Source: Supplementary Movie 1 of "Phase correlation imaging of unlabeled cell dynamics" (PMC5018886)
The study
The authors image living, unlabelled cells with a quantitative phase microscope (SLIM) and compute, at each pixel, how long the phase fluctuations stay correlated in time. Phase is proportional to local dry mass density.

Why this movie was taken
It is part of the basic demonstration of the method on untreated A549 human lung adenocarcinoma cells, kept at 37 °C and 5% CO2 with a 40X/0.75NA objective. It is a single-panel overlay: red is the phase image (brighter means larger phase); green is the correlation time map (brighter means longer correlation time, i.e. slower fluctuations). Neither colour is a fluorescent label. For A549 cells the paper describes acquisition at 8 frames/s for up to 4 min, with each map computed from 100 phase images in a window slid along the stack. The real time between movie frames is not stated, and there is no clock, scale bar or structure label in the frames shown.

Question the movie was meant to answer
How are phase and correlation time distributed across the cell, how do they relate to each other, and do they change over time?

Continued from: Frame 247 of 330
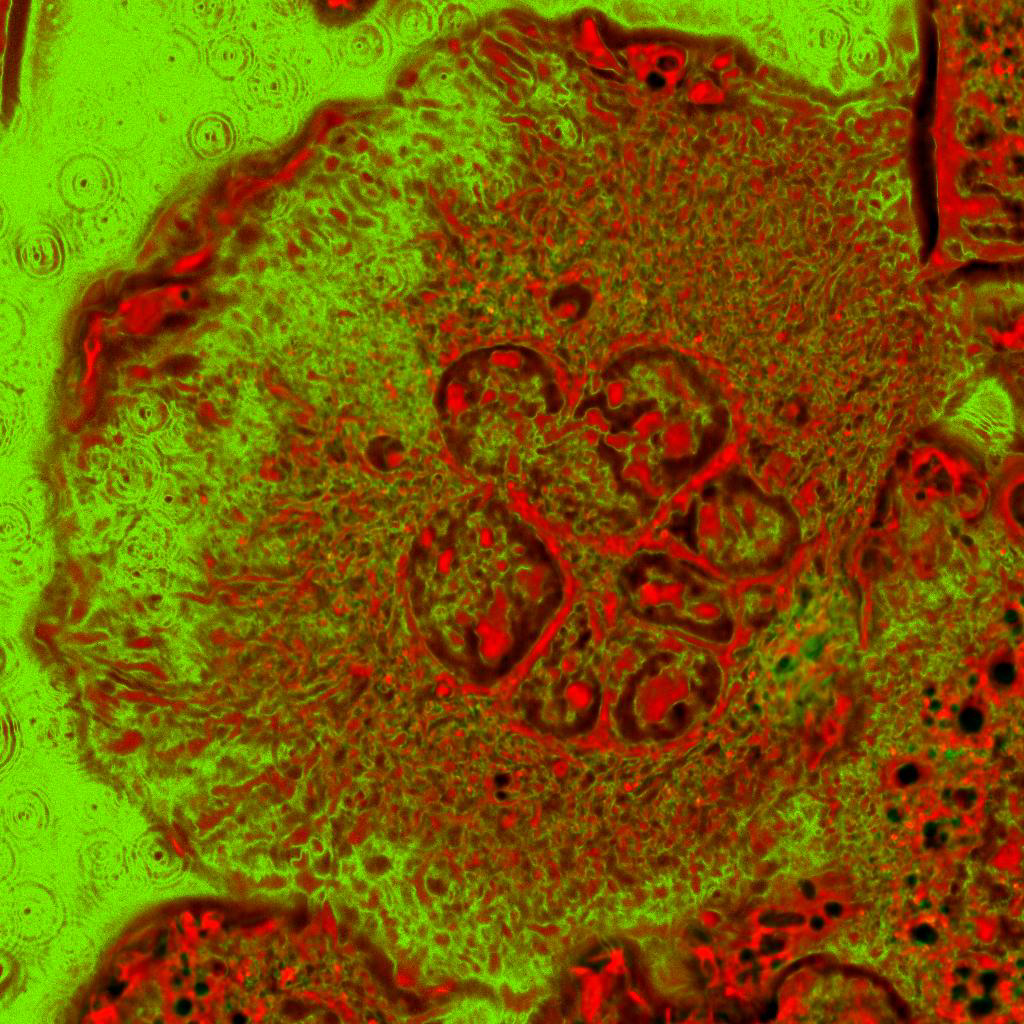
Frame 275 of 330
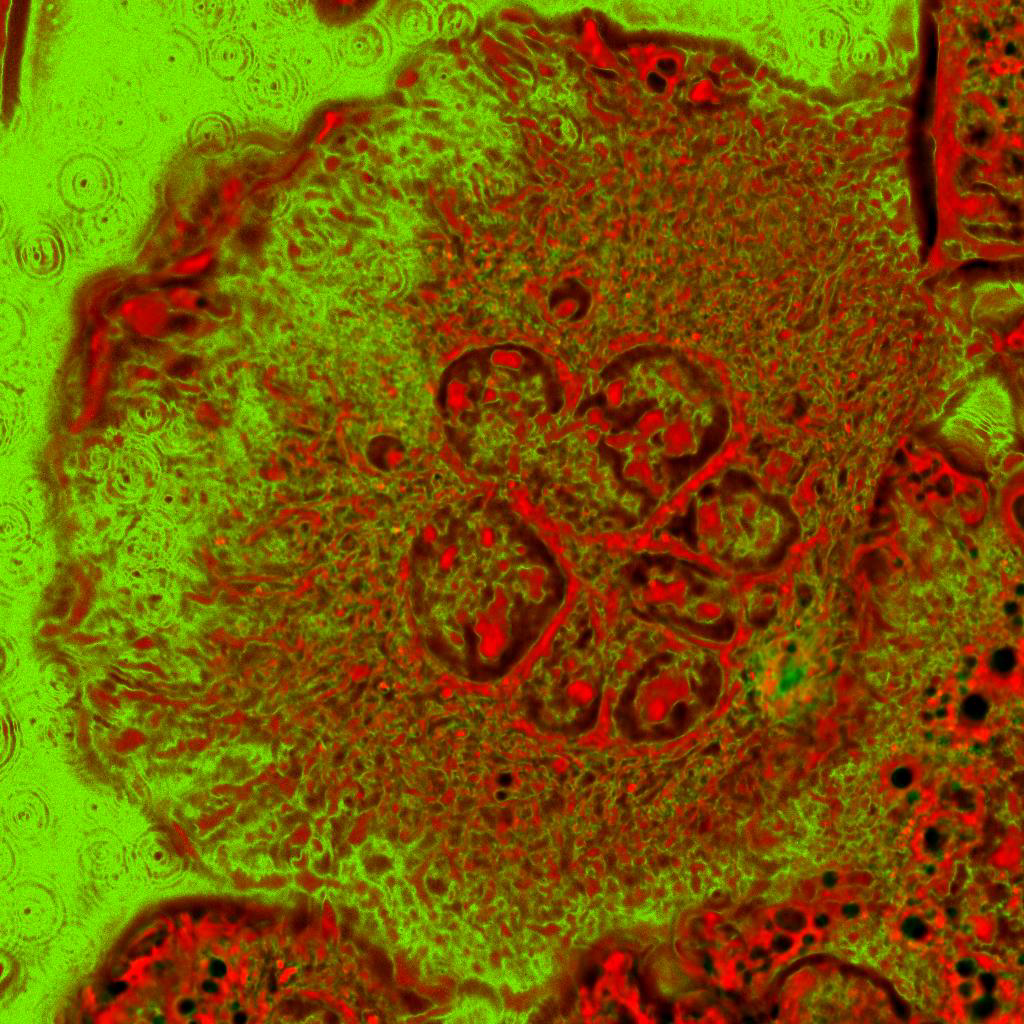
The giant cell pushes a new thin flap outward from its side margin while its older folds recede or compact. The flap arches into the medium from a stretch that had only a low ruffle; its weak contrast suggests a membrane sheet with little mass, probably extended by actin polymerisation. Beside it, the dense mass rounds into a smoother clump, and the nearby fold straightens. The small low-phase vacuole at the inner end of that mass begins to move inward, by about a tenth of a nuclear width.

On the upper edge, the thick-walled ring loses wall density, leaving two low-phase spaces with thinner partitions, while the neighbouring clump shrinks. These two stay near the margin.

The ridge near the nuclei loses its loop and flattens into a diffuse patch, as a transient ruffle would. At the right-hand neighbour's border, the mesh becomes a denser fold dotted with small spaces. At the lower border, the long low-phase slot shortens and rounds up, as a sealed compartment would, while three small vacuoles move ahead of it into the neighbour.

The blurred patch compacts and sharpens again, so its earlier fading was probably temporary defocus. The nuclei stay put. The lamella remains slower than the organelle-rich cytoplasm, but its correlation times near the upper margin have fallen as more granular and thread-like texture spreads into it.

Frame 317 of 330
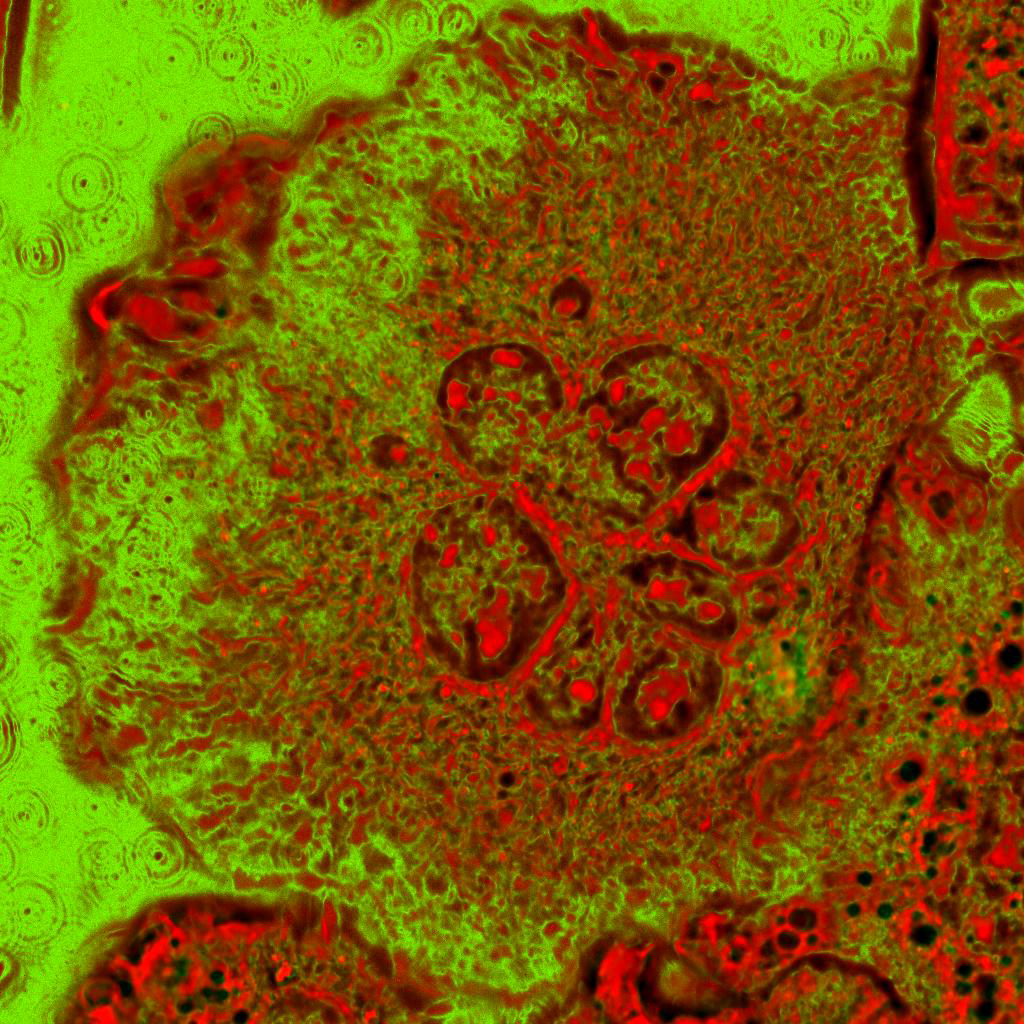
The giant cell is filling out its newest protrusion: the pale flap on its side margin broadens and becomes packed with folded, denser material, probably as actin assembles and the membrane rolls back over itself. Just beyond it, a dense crescent sharpens at the outer edge while the long fold trailing from it thins. The small low-phase vacuole beside the dense mass separates from it and moves a further seventh of a nuclear width inward, which makes uptake at this margin likely. On the upper edge, both paired spaces shrink and one becomes much paler, while their dense surround fades.

Where the giant cell meets the vacuolated neighbour, the diffuse patch steadily condenses into a longer, curved ridge with a looped end. This recurrence supports a ruffle, probably at an overlapping cell edge. The right-hand neighbour's dotted fold opens around one larger space, and the lower border fold thickens and curls.

The three small vacuoles from the lower fold move steadily toward the neighbour's interior, about a quarter of a nuclear width, while larger compartments nearer the fold lag behind. Their faster, shared direction argues for inward transport or cytoplasmic flow rather than jostling. The blurred patch reorients nearly in place. The nuclei stay put, and the lamella remains slower than the cytoplasm.

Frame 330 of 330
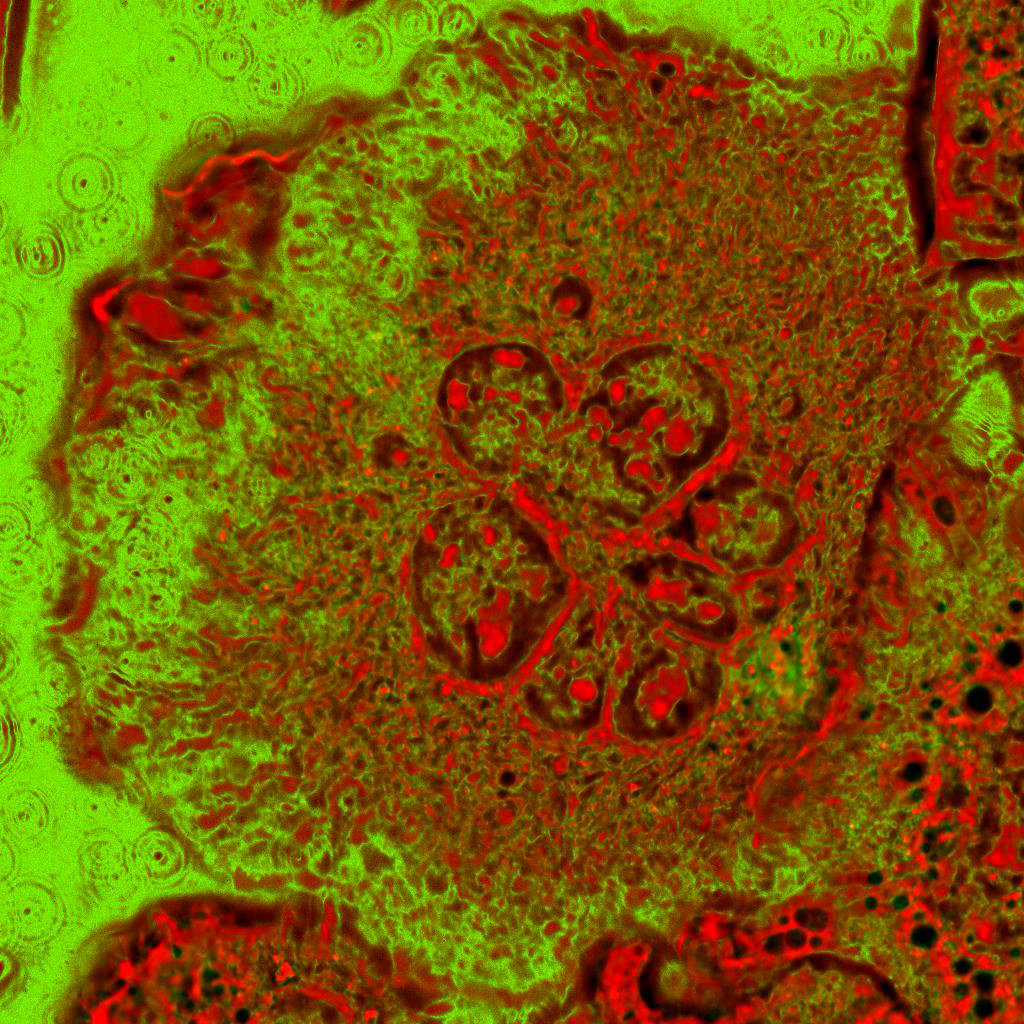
The giant cell folds its newest flap at the rim: over this short interval, a dense, wavy ridge sharpens along the flap's outer edge, probably as actin-rich membrane lifts or rolls back there. The neighbouring dense crescent shortens slightly, and the dense clump on the upper edge shrinks further. The small vacuole that left the side margin speeds up and heads deeper into the lamella, a sixth of a nuclear width in these few frames, as if newly engaged by transport or flow. The ridge at the boundary with the vacuolated neighbour narrows into a sharper line, again fitting a ruffle or overlapping cell edge.

In the right-hand neighbour, the enlarged low-phase space stretches into an oval as its surrounding fold fades. The three vacuoles from the lower fold reach the neighbour's established vacuoles, though the motor or force is unknown.

The nuclei hardly move here, but over the movie they creep by roughly a twentieth to a seventh of a nuclear width. Correlation time stays longest in the lamella and shortest in both dense folds and nucleoli and low-phase vacuoles, so it falls with local phase contrast of either sign rather than with mass. It also declines over the movie, by about a fifth in the larger nuclei and more in the upper lamella, against about 6% in medium. Because each map averages 100 phase images, briefer fluctuations could be hidden.

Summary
The giant A549 cell couples a restless edge to a nearly steady interior. Its several nuclei or nuclear lobes, with dense bodies that are probably nucleoli, stay clustered from frame 1 to 330, creeping only about a twentieth to a seventh of a nuclear width. Around them lies organelle-rich cytoplasm, giving way to a smooth lamella whose margin ruffles, probably through actin assembly, retraction and membrane tension.

On the upper margin, cups and ring-shaped folds form by frames 77–109. One cup becomes a solid clump by 247, while two paired low-phase spaces persist to 330, shrinking as the folds around them fade. On the side margin, dense folds repeatedly condense and spread, and a small vacuole is enclosed around 208–247 and moves about half a nuclear width inward by 330. A pale flap extends by 275, fills with folded material by 317 and gains a wavy rim by 330, while older folds on the margin below disperse (179–275). The outline changes locally, but the whole cell does not migrate. At the lower border, a vacuole leaves a fold at about 48–72 and travels roughly one nuclear width into the vacuolated neighbour by 330, with others following. A ridge at the boundary with that neighbour forms around 213–247, flattens by 275 and returns, longer, by 317–330. Real durations are unknown because the frame interval is not stated.

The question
Partly answered. The phase image shows local contrast: nucleoli, ruffles and threads are dense and vacuoles are low, but medium, lamella and cytoplasm have almost the same average. Correlation time is long in the lamella, intermediate in pale nucleoplasm, shorter in organelle-rich cytoplasm, and shortest in nucleoli, ruffles and vacuoles. Its relation to phase is not inverse but peaked: within the giant cell the correlation with phase is near zero (about −0.05), but with distance from the background phase it is about −0.6. The longest times therefore sit at near-background phase, and both denser and less dense structures score shorter. Whether this reflects faster motion, or partly how strongly each structure contrasts with a fixed background, cannot be decided here. This pattern persists from frame 1 to 330, but the displayed values decline: about a fifth in the larger nuclei, most of it before frame 144, and 12–26% in the lamella sampled near the side and upper margins, against about 6% in medium. More textured material entering the lamella probably contributes there; the cause in the nuclei is unknown. Locally, the new flap brings dense folds and shorter correlation times (247–330). No absolute times can be read from the overlay, and 100-image windows hide brief changes.

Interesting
First, vacuoles leave ruffles and move inward, at the lower border (from 48–72) and at the giant cell's side margin (208–330). In macrophages, most macropinosomes form when neighbouring ruffles collide, and can round up before detaching and moving off (PMC8355319); A549 cells carry a KRAS mutation (PMC7926983), and KRAS-mutant cancer cells upregulate macropinocytosis (PMC6265907). I am fairly confident that these are macropinosomes, but sealing and fluid content are not shown. Fluorescent dextran with a membrane marker, with and without the macropinocytosis inhibitor EIPA, would test uptake.

Second, the clustered nuclei and small round bodies (throughout) suggest a polyploid cell with micronuclei, perhaps after failed cytokinesis or missegregation. I am confident that the nuclei are abnormal, but unsure whether they are separate or lobed, and of their origin. DNA and lamin staining with confocal stacks would resolve the structure; DNA content and lineage imaging would test the origin.

Third, three small vacuoles from the lower fold join the neighbour's established vacuoles by 330, so that cell's vacuoles may be partly of ruffle origin. I am confident of the movement, but not of its driver or of the older vacuoles' origin. Tracking during nocodazole or myosin inhibition would test transport against flow, and endosomal and lysosomal markers would identify the vacuoles.

